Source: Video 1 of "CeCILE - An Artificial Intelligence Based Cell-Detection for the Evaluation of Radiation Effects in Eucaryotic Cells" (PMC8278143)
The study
The authors train a deep-learning detector (CeCILE, a faster RCNN) to find and classify unlabelled cells in phase-contrast videos, and test it on cultured cells after irradiation, alongside manual labelling and standard assays.

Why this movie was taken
It is the irradiated sample; a sham sample is in Video 2. CHO-K1 hamster cells on gelatin-coated glass received 4 Gy of 20 MeV protons before filming. Single panel, greyscale phase contrast, 10x objective, no fluorescent marker. White boxes with a centre dot are software predictions, which can be wrong or missing. Labels: liv (attached, flat), round (detached, bright edge), div (dividing, daughters not fully separated), dead (dark inside, bubbles). Imaged every 5 min for 2 days; the first frame counts as 5 min and frame 576 as 48 h. The file has about 287 distinct images among 576 frames, so its exact frame spacing is unsure. No clock or scale bar is described.

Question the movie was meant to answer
How do cell number, cell state, division and death change over time after irradiation, and how well does the software detect and classify the cells?

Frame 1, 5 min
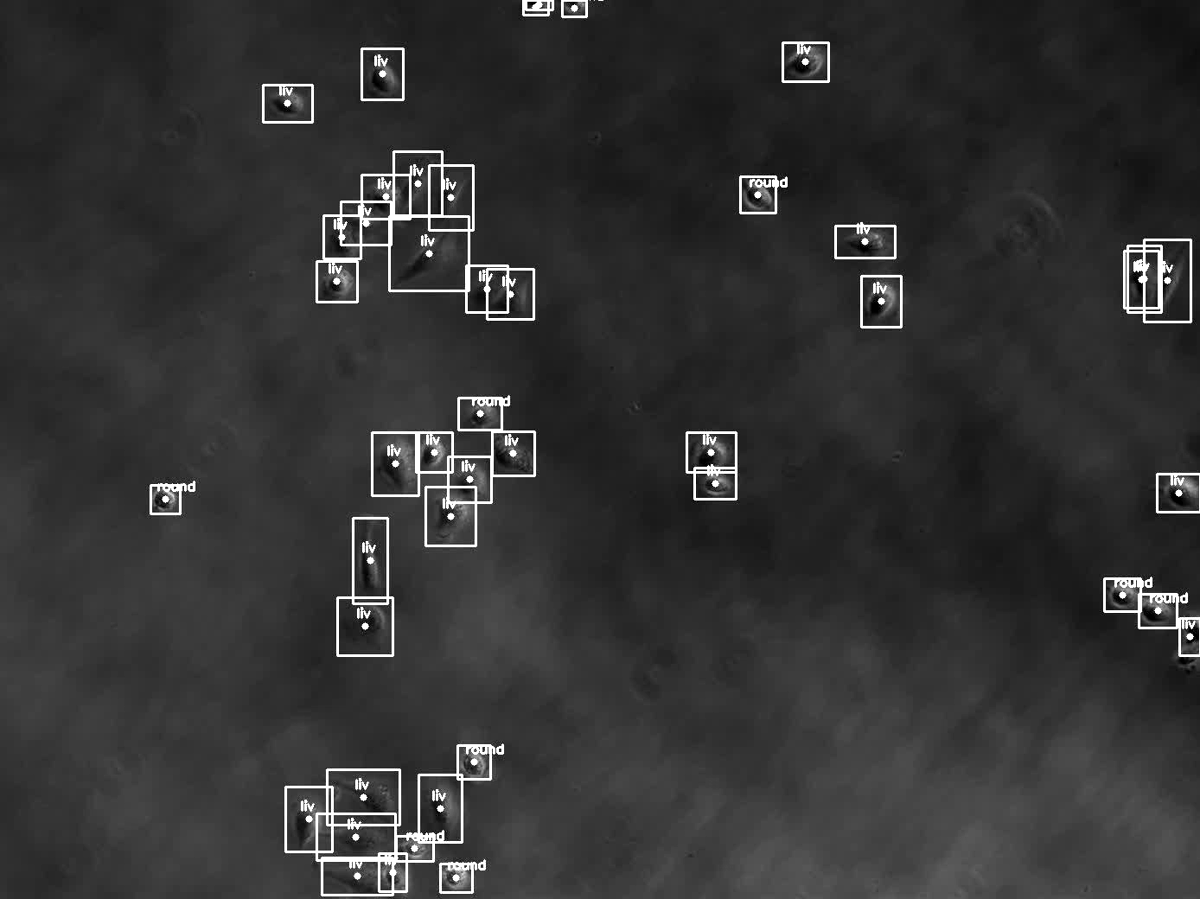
These are CHO-K1 hamster cells, an epithelial-like line that grips gelatin through integrin adhesions, spreads, crawls and divides roughly twice a day in good culture. To divide, a cell loosens its adhesions and rounds up, then splits and its daughters flatten again, so in unlabelled phase contrast cell shape reports attachment and cycle state. The 4 Gy of protons will have broken DNA in essentially every nucleus. From other work, CHO-K1 cells, whose p53 is defective, hold G1 poorly and delay mainly in G2, then often enter mitosis with unrepaired damage; failed divisions, giant cells and late death can follow. The movie asks how that balance plays out over two days.

At the start the population is sparse and mostly attached: about 44 boxes, some probably duplicates, lie over small loose groups and single cells with plenty of free substrate, so crowding should not limit early growth. Most are called liv, and several are visibly elongated or spread. Eight are called round, which could mean incomplete spreading, recent handling or approaching mitosis; one frame cannot separate these. No cell is labelled div or dead, which fits an early G2 block but, in so few cells, does not demonstrate one. The DNA damage itself is invisible here.

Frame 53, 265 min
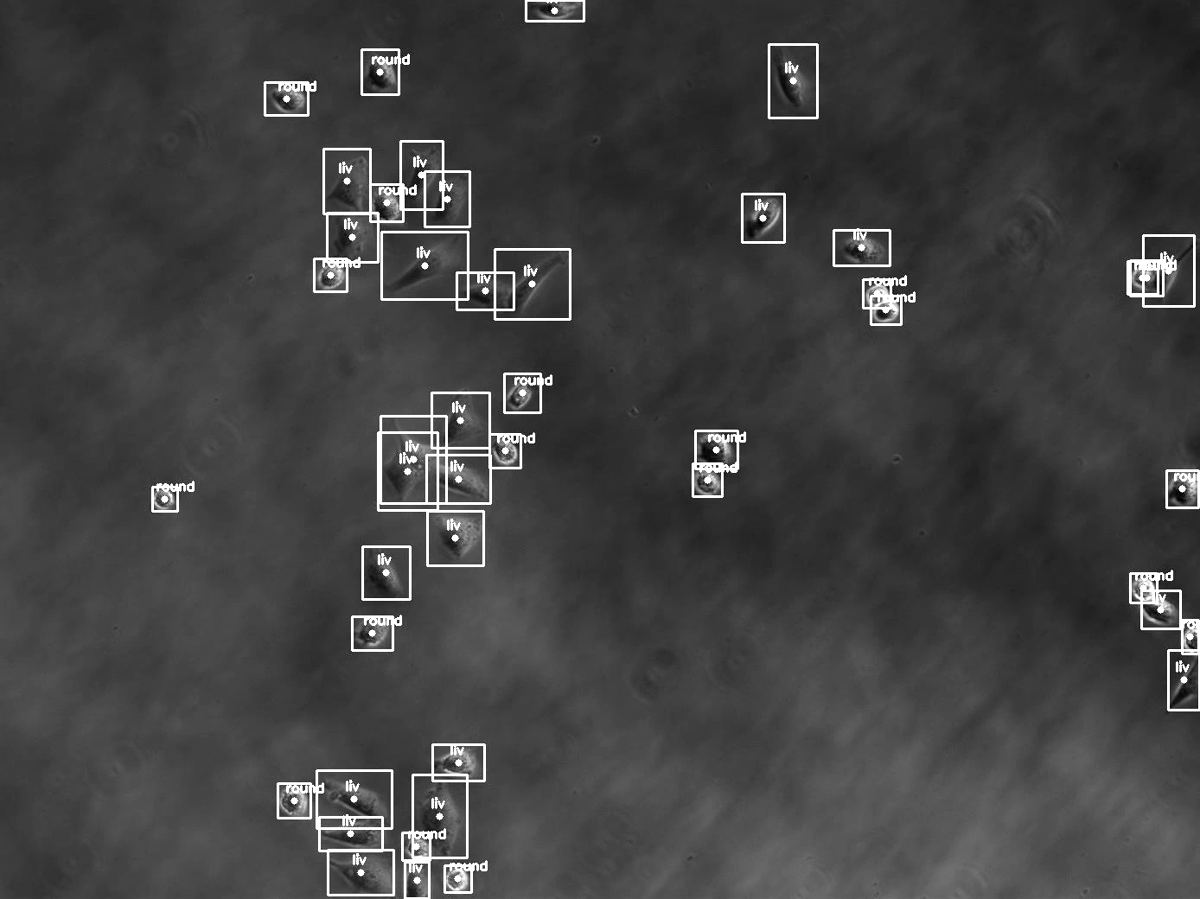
Irradiation has not shut mitosis off completely. One cell in the central group stays long and flat past 135 min, rounds up with a bright edge by 180 min, carries two round boxes at 220 min and is two separately boxed, attached cells by 255 to 260 min. That is the timing and outcome of a normal mitosis, although at 265 min the boxes overlap again. A second cell, right of centre, becomes two small touching round cells by 265 min, probably new daughters. Both cells were probably late in G2 when hit, or damaged lightly enough to pass the checkpoint. Two likely divisions among about 45 boxes are far below the ten or so expected from steady growth, which fits a delay. The matched sham gains hardly any boxes over the same hours either, so recovery from plating or handling may explain much of the slow start.

Round calls rise from eight to about 19. Several of these cells stay round for hours, too long for ordinary mitosis, so weak adhesion or contraction is likelier, with prolonged mitotic arrest possible. One such cell respreads, so rounding is reversible. The brief dead labels revert, so no death is established.

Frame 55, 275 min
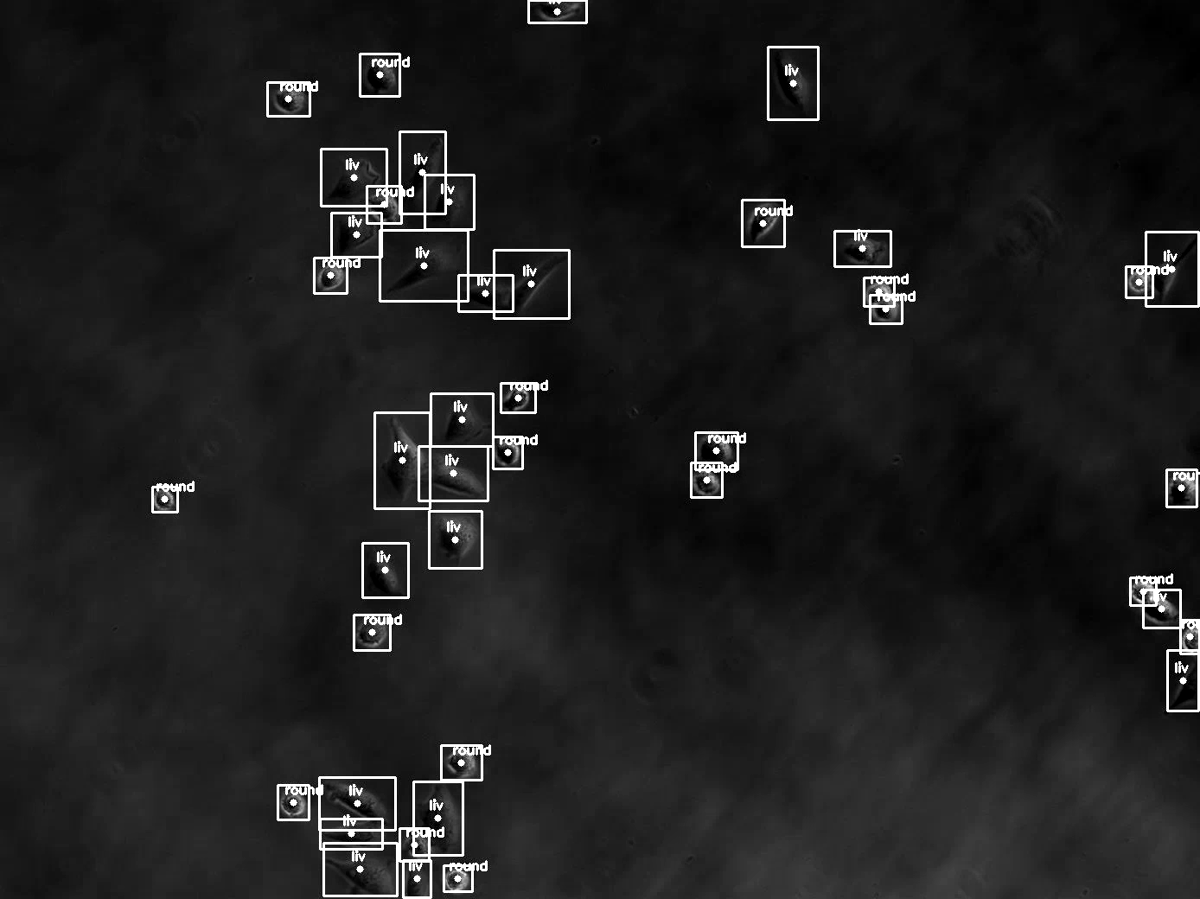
The cells continue to crawl and spread, with no clear division or death in these ten minutes, so this short window says little about the G2 delay. In the upper left group, one attached cell pushes a ruffled edge toward its neighbours and another lengthens outward. Rac-driven actin assembly and new integrin contacts probably drive both; this machinery does not need intact DNA.

At the left of the central group, one box now covers the place where two attached bodies were boxed separately at 255 to 260 min. The two daughters of the earlier division probably lie close together under a single box, so the change is in detection and does not show that the cell respread without splitting.

The touching round cells right of centre remain paired and have not flattened. Round calls reach 21, but one newly relabelled cell hardly changes shape; only the one above the bottom group visibly narrows, suggesting slight retraction. Dimmer illumination makes edge brightness unreliable here.

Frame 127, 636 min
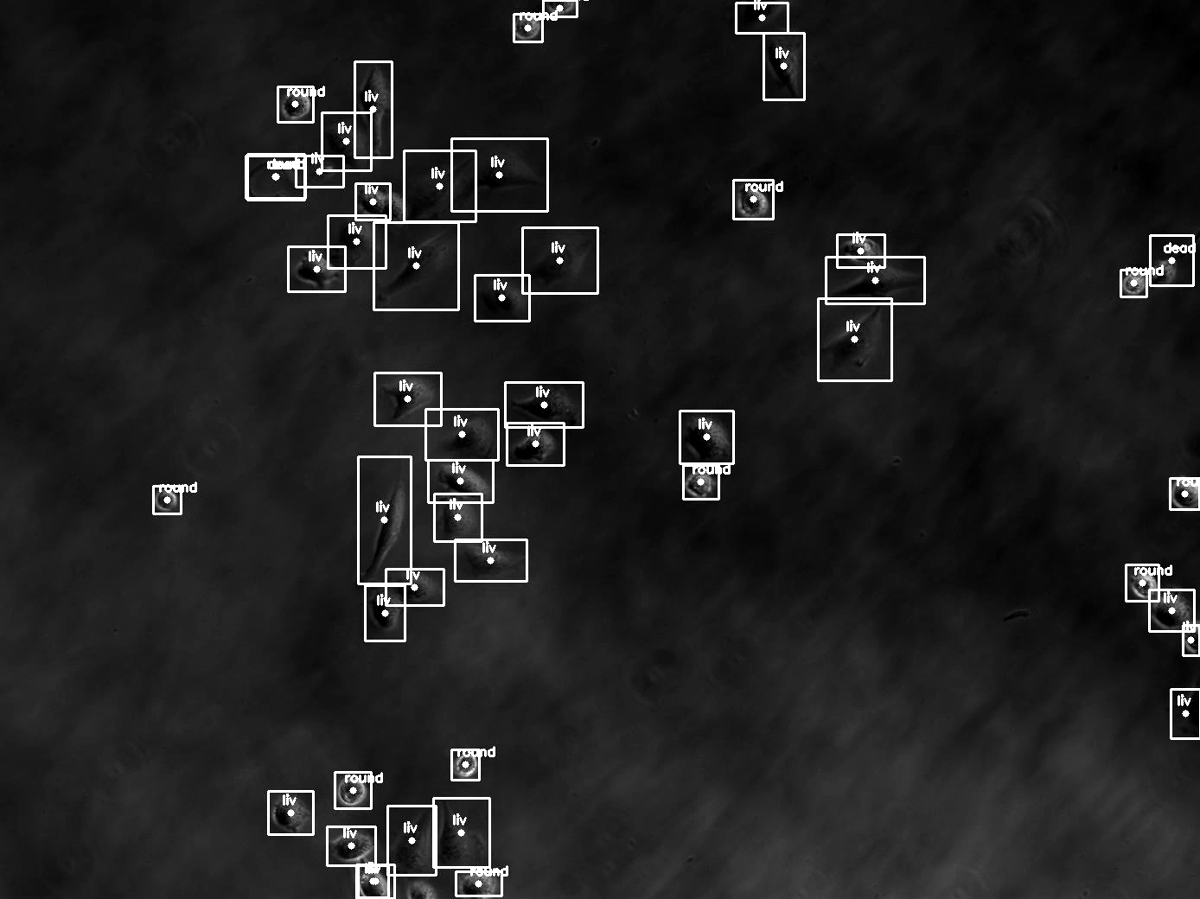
The population is recovering its adhesion and still dividing slowly. Round calls fall from 21 to about 11: the two long-rounded cells beside the central group flatten from about 516 min, so weak spreading explains them better than mitotic arrest. Integrin contacts and actin probably rebuild despite the DNA damage.

Three divisions look likely. In the bottom group, a large cell flat at 336 min is round at 351 and two attached cells by 381, a brisk mitosis. In the central group, a flat cell compacts near 396 min and is two cells by 516. In the upper left group, a cell that had been mostly round for hours becomes two touching bodies at 621 min, so long rounding did not prevent division. The earlier touching pair in the right-hand trio spreads and separates, as daughters do. Some cells may be escaping a G2 delay, but over these ten hours boxes barely rise in the sham either, so radiation cannot be credited with the lull. One bottom-group cell has newly rounded, possibly entering mitosis.

A stretched cell at the right edge collapses between 446 and 451 min into a compact, granular body and stays labelled dead, the first convincing death. The newer dead label at upper left marks a thin-rimmed, empty-looking sac that appears within five minutes, probably drifting membrane or a large bleb, not a dying cell.

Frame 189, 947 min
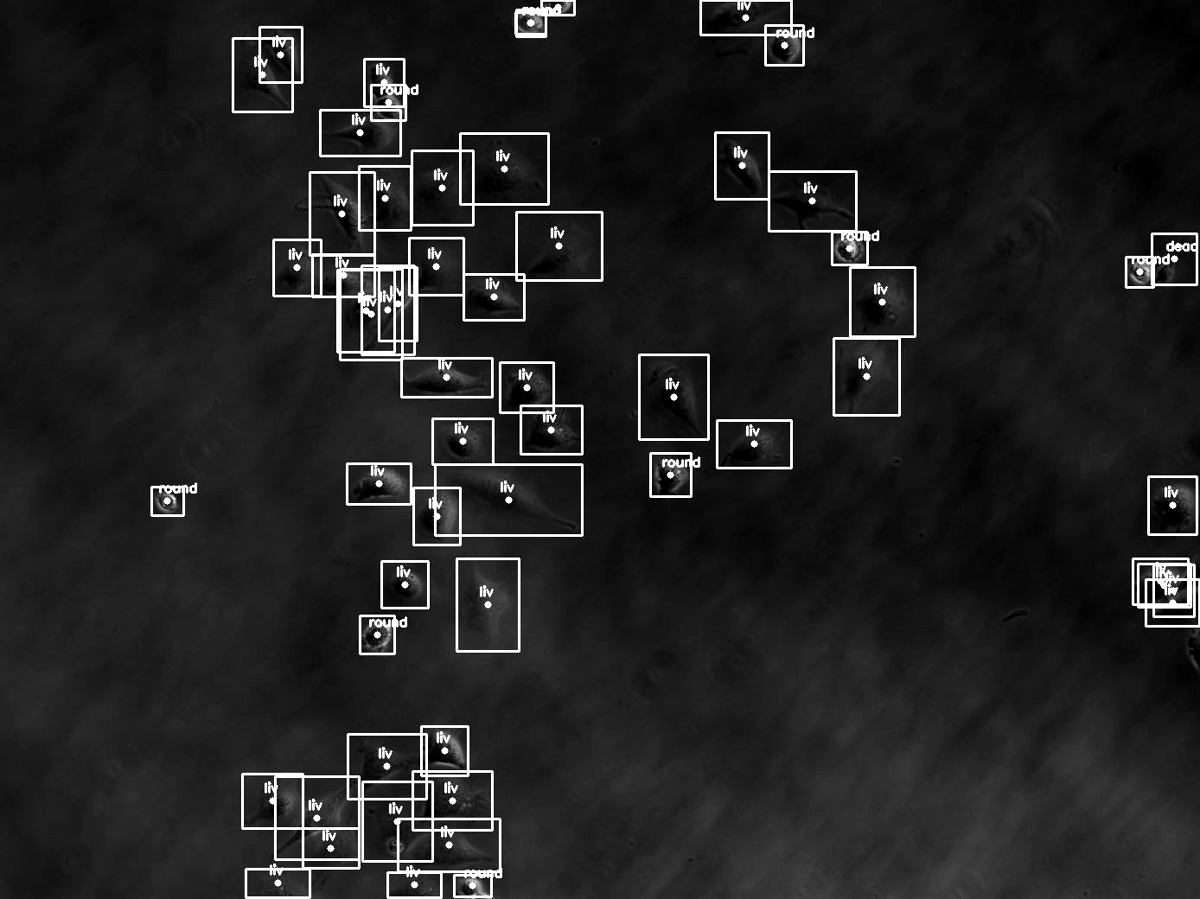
More cells are now getting through mitosis. That would fit an easing G2 delay, but sham boxes begin to climb at about the same time, so it may be growth resuming after plating. I count at least six likely divisions. The bottom-group cell I suspected was entering mitosis gives way to two cells by 666 min. In the pair right of centre, the upper cell rounds by 686 min and leaves two cells by 741. At the left of the upper left group, a cell round at 786 is two bodies by 826. The rounded cell at the upper-left margin becomes a pair by about 897. The isolated round cell near the right-hand trio is two attached cells by 867, after being called round for most of the movie so far; it was probably weakly attached before dividing, though a stalled spindle is possible. At the top of the upper left group, a flat cell rounds by 927 and is two touching bodies at 947.

The daughters flatten and crawl apart, rebuilding adhesions. One central cell stretches into a long spindle without dividing, which alone does not show abnormal growth.

The right-edge remnant stays small, granular and labelled dead, so that death looks secure. The thin-rimmed sac at upper left loses its box, stays tethered beside one of the new daughters and slowly shrinks, which confirms that its dead label was not a cell's fate.

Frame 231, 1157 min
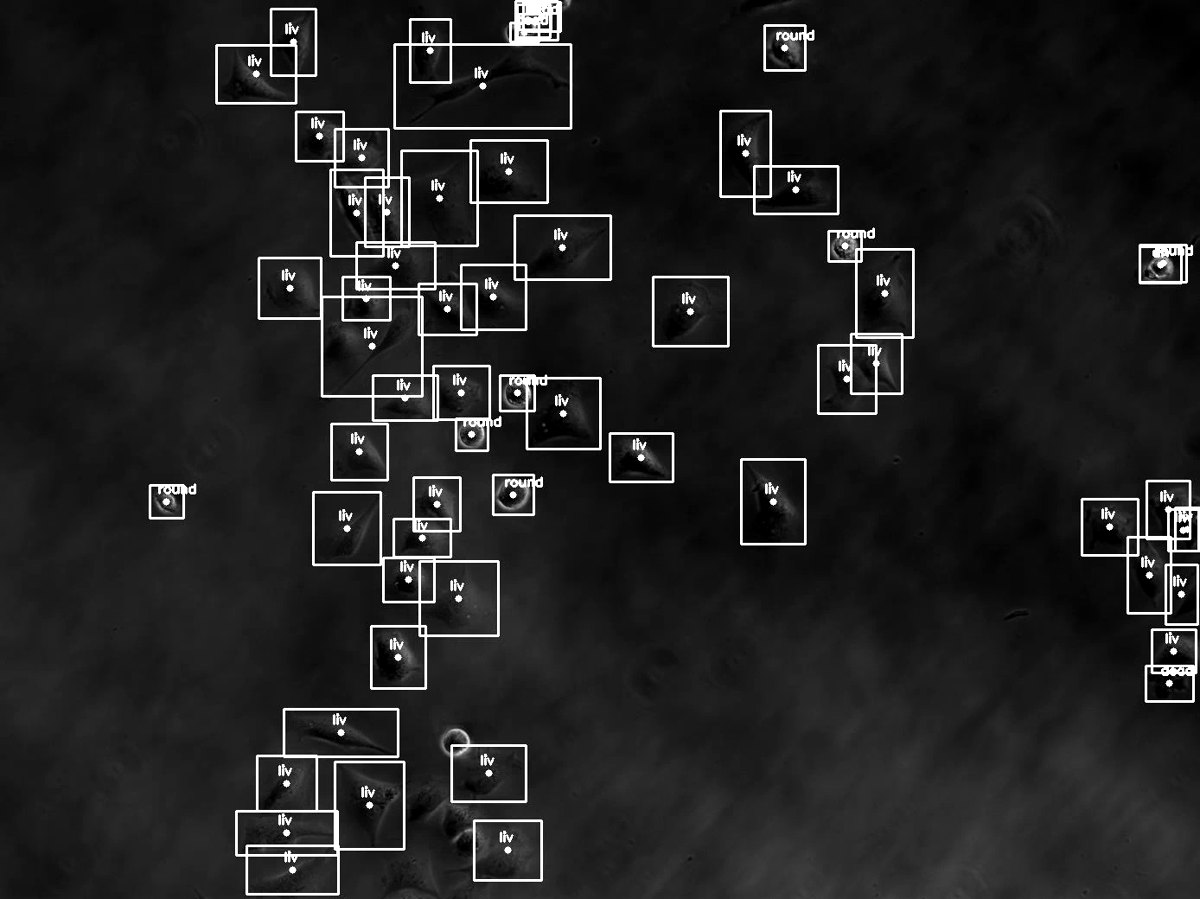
The population keeps dividing at a slightly faster pace: I count at least five likely divisions in 210 minutes, against six or more in the previous 311. That fits further release from G2, though growing cell number also raises the count and sham boxes rise by a similar factor. In the lower pair of the right-hand column, a cell still flat at 1052 min is two touching round cells by 1087 and two attached ones by 1122, so mitosis can run at near-normal speed despite the dose. One central cell rounds for at least 70 minutes before leaving two daughters; another, round at 992, is two by 1052. A cell in the upper left group and one below the central cluster also become pairs.

Three central cells round up between 1122 and 1157 min, including the long spindle I noted earlier, probably entering mitosis as they dismantle adhesions and their cortex stiffens. Another rounds from 1017 to 1087 and respreads apparently undivided, through simple retraction or failed mitosis.

In the bottom group, a bright round cell and darker neighbours have no boxes, so fewer boxes there do not mean cell loss. At the right edge, the round neighbour of the dead cell comes to lie over its granular remnant between about 1030 and 1100 min, and granules still show on it at 1122. It probably covered or engulfed the remnant, which explains the overlapping round and dead labels.

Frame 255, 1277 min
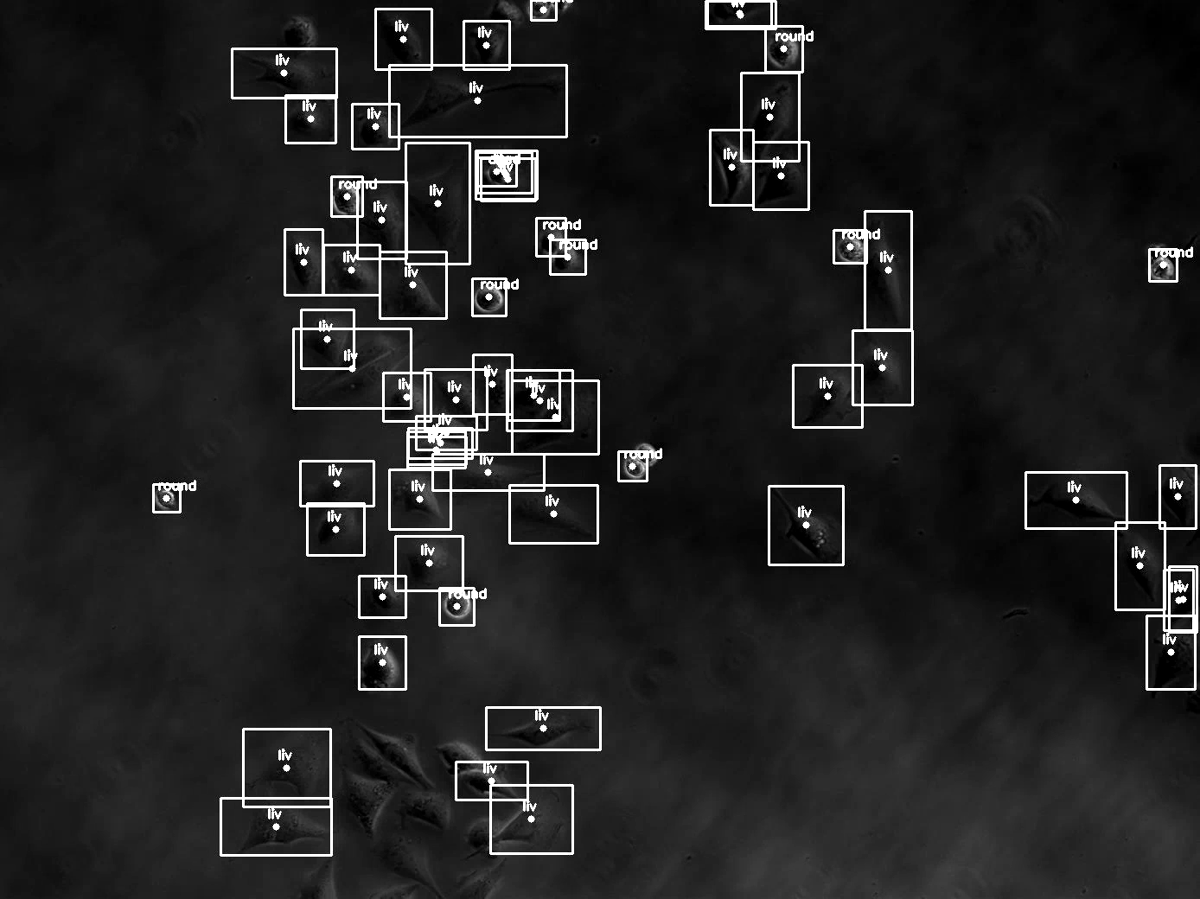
Mitosis is running at a faster apparent pace, with a wave of cells rounding and splitting, which fits continued release from G2, although growth alone could also give it. The three central cells that had rounded were indeed entering mitosis: two become attached pairs by about 1197 min and the third by 1237. The bright unboxed cell in the bottom group also appears to split by 1177 min, and its probable daughters spread.

More follow. Near the top of the central cluster, one cell is flat at 1237 min, round at 1257 and two touching round cells at 1277, near-normal speed. Its upper neighbour rounds by 1237 and now carries stacked boxes including dead, probably a misread division. The cell to the cluster's right rounds and now looks double. Three others have just rounded; their outcome is open.

One isolated cell crawls to join the upper right pair, so motility survives irradiation. At the right edge only the round label remains, but that body is the dead cell's neighbour, so the change does not undo the death. Several plainly attached bottom-group cells lack boxes, so box counts understate growth there.

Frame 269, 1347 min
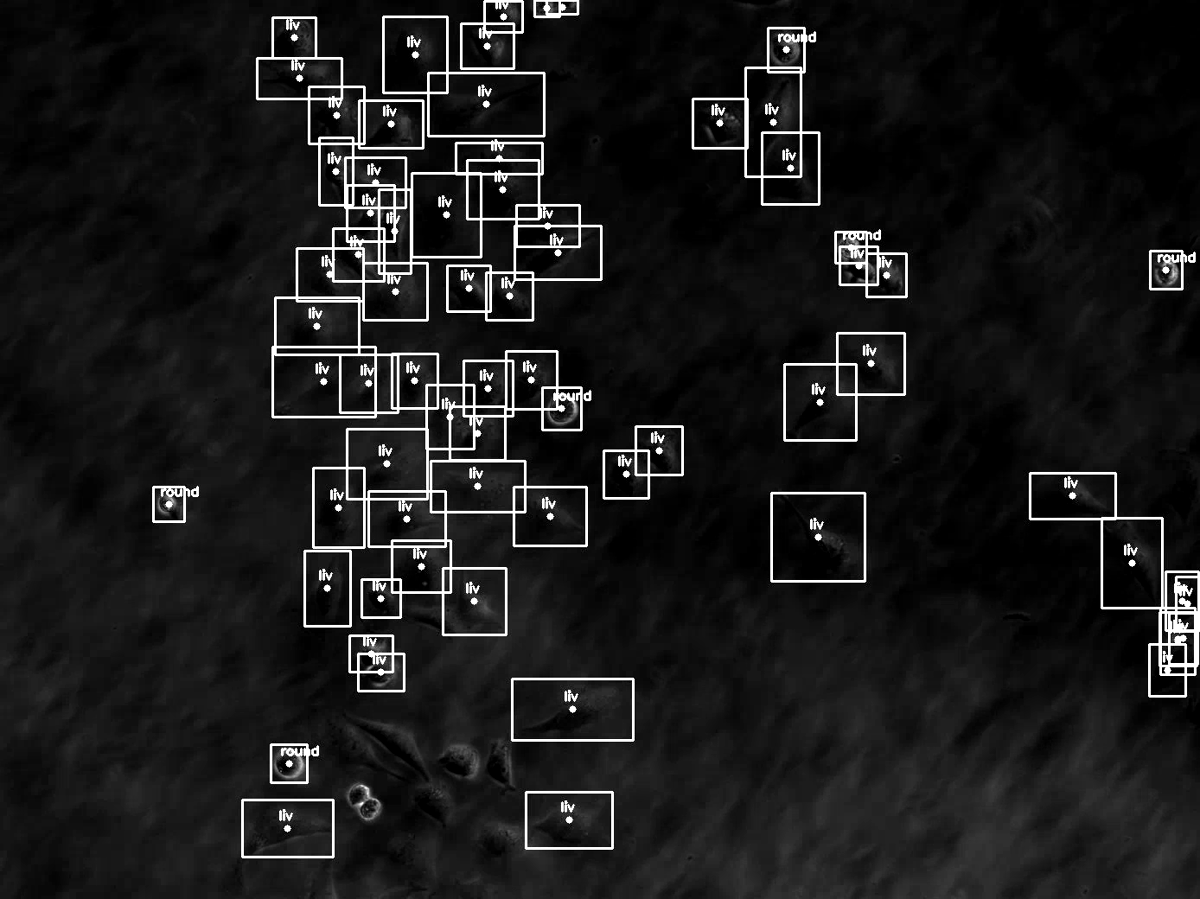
Mitosis has intensified: I count about seven likely new divisions in 70 minutes. That is more than the roughly three or four expected from an unsynchronised population this size doubling every 14 hours or so. Cells leaving G2 together could produce this, but the count is small, and boxes have risen about 1.4-fold since the start here and in the sham alike, so radiation need not be the cause.

The three cells just rounded at 1277 min have apparently all split. In the bottom group, one cell is flat at 1322, round by 1337 and two touching bright cells by 1347. The cell below the central cluster takes longer, rounding by 1302 and separating by 1347. Spindle assembly and cytokinesis therefore still work in these cells, though normal shape does not show intact chromosomes. An elongated upper-left cell and one in the right-hand trio also round and split.

The stacked dead label has resolved into two attached cells, confirming a misread division. Two cells have newly rounded, probably for mitosis, while several isolated cells stay round, which fits poor attachment or arrest. The detector misses the touching bottom-group daughters entirely.

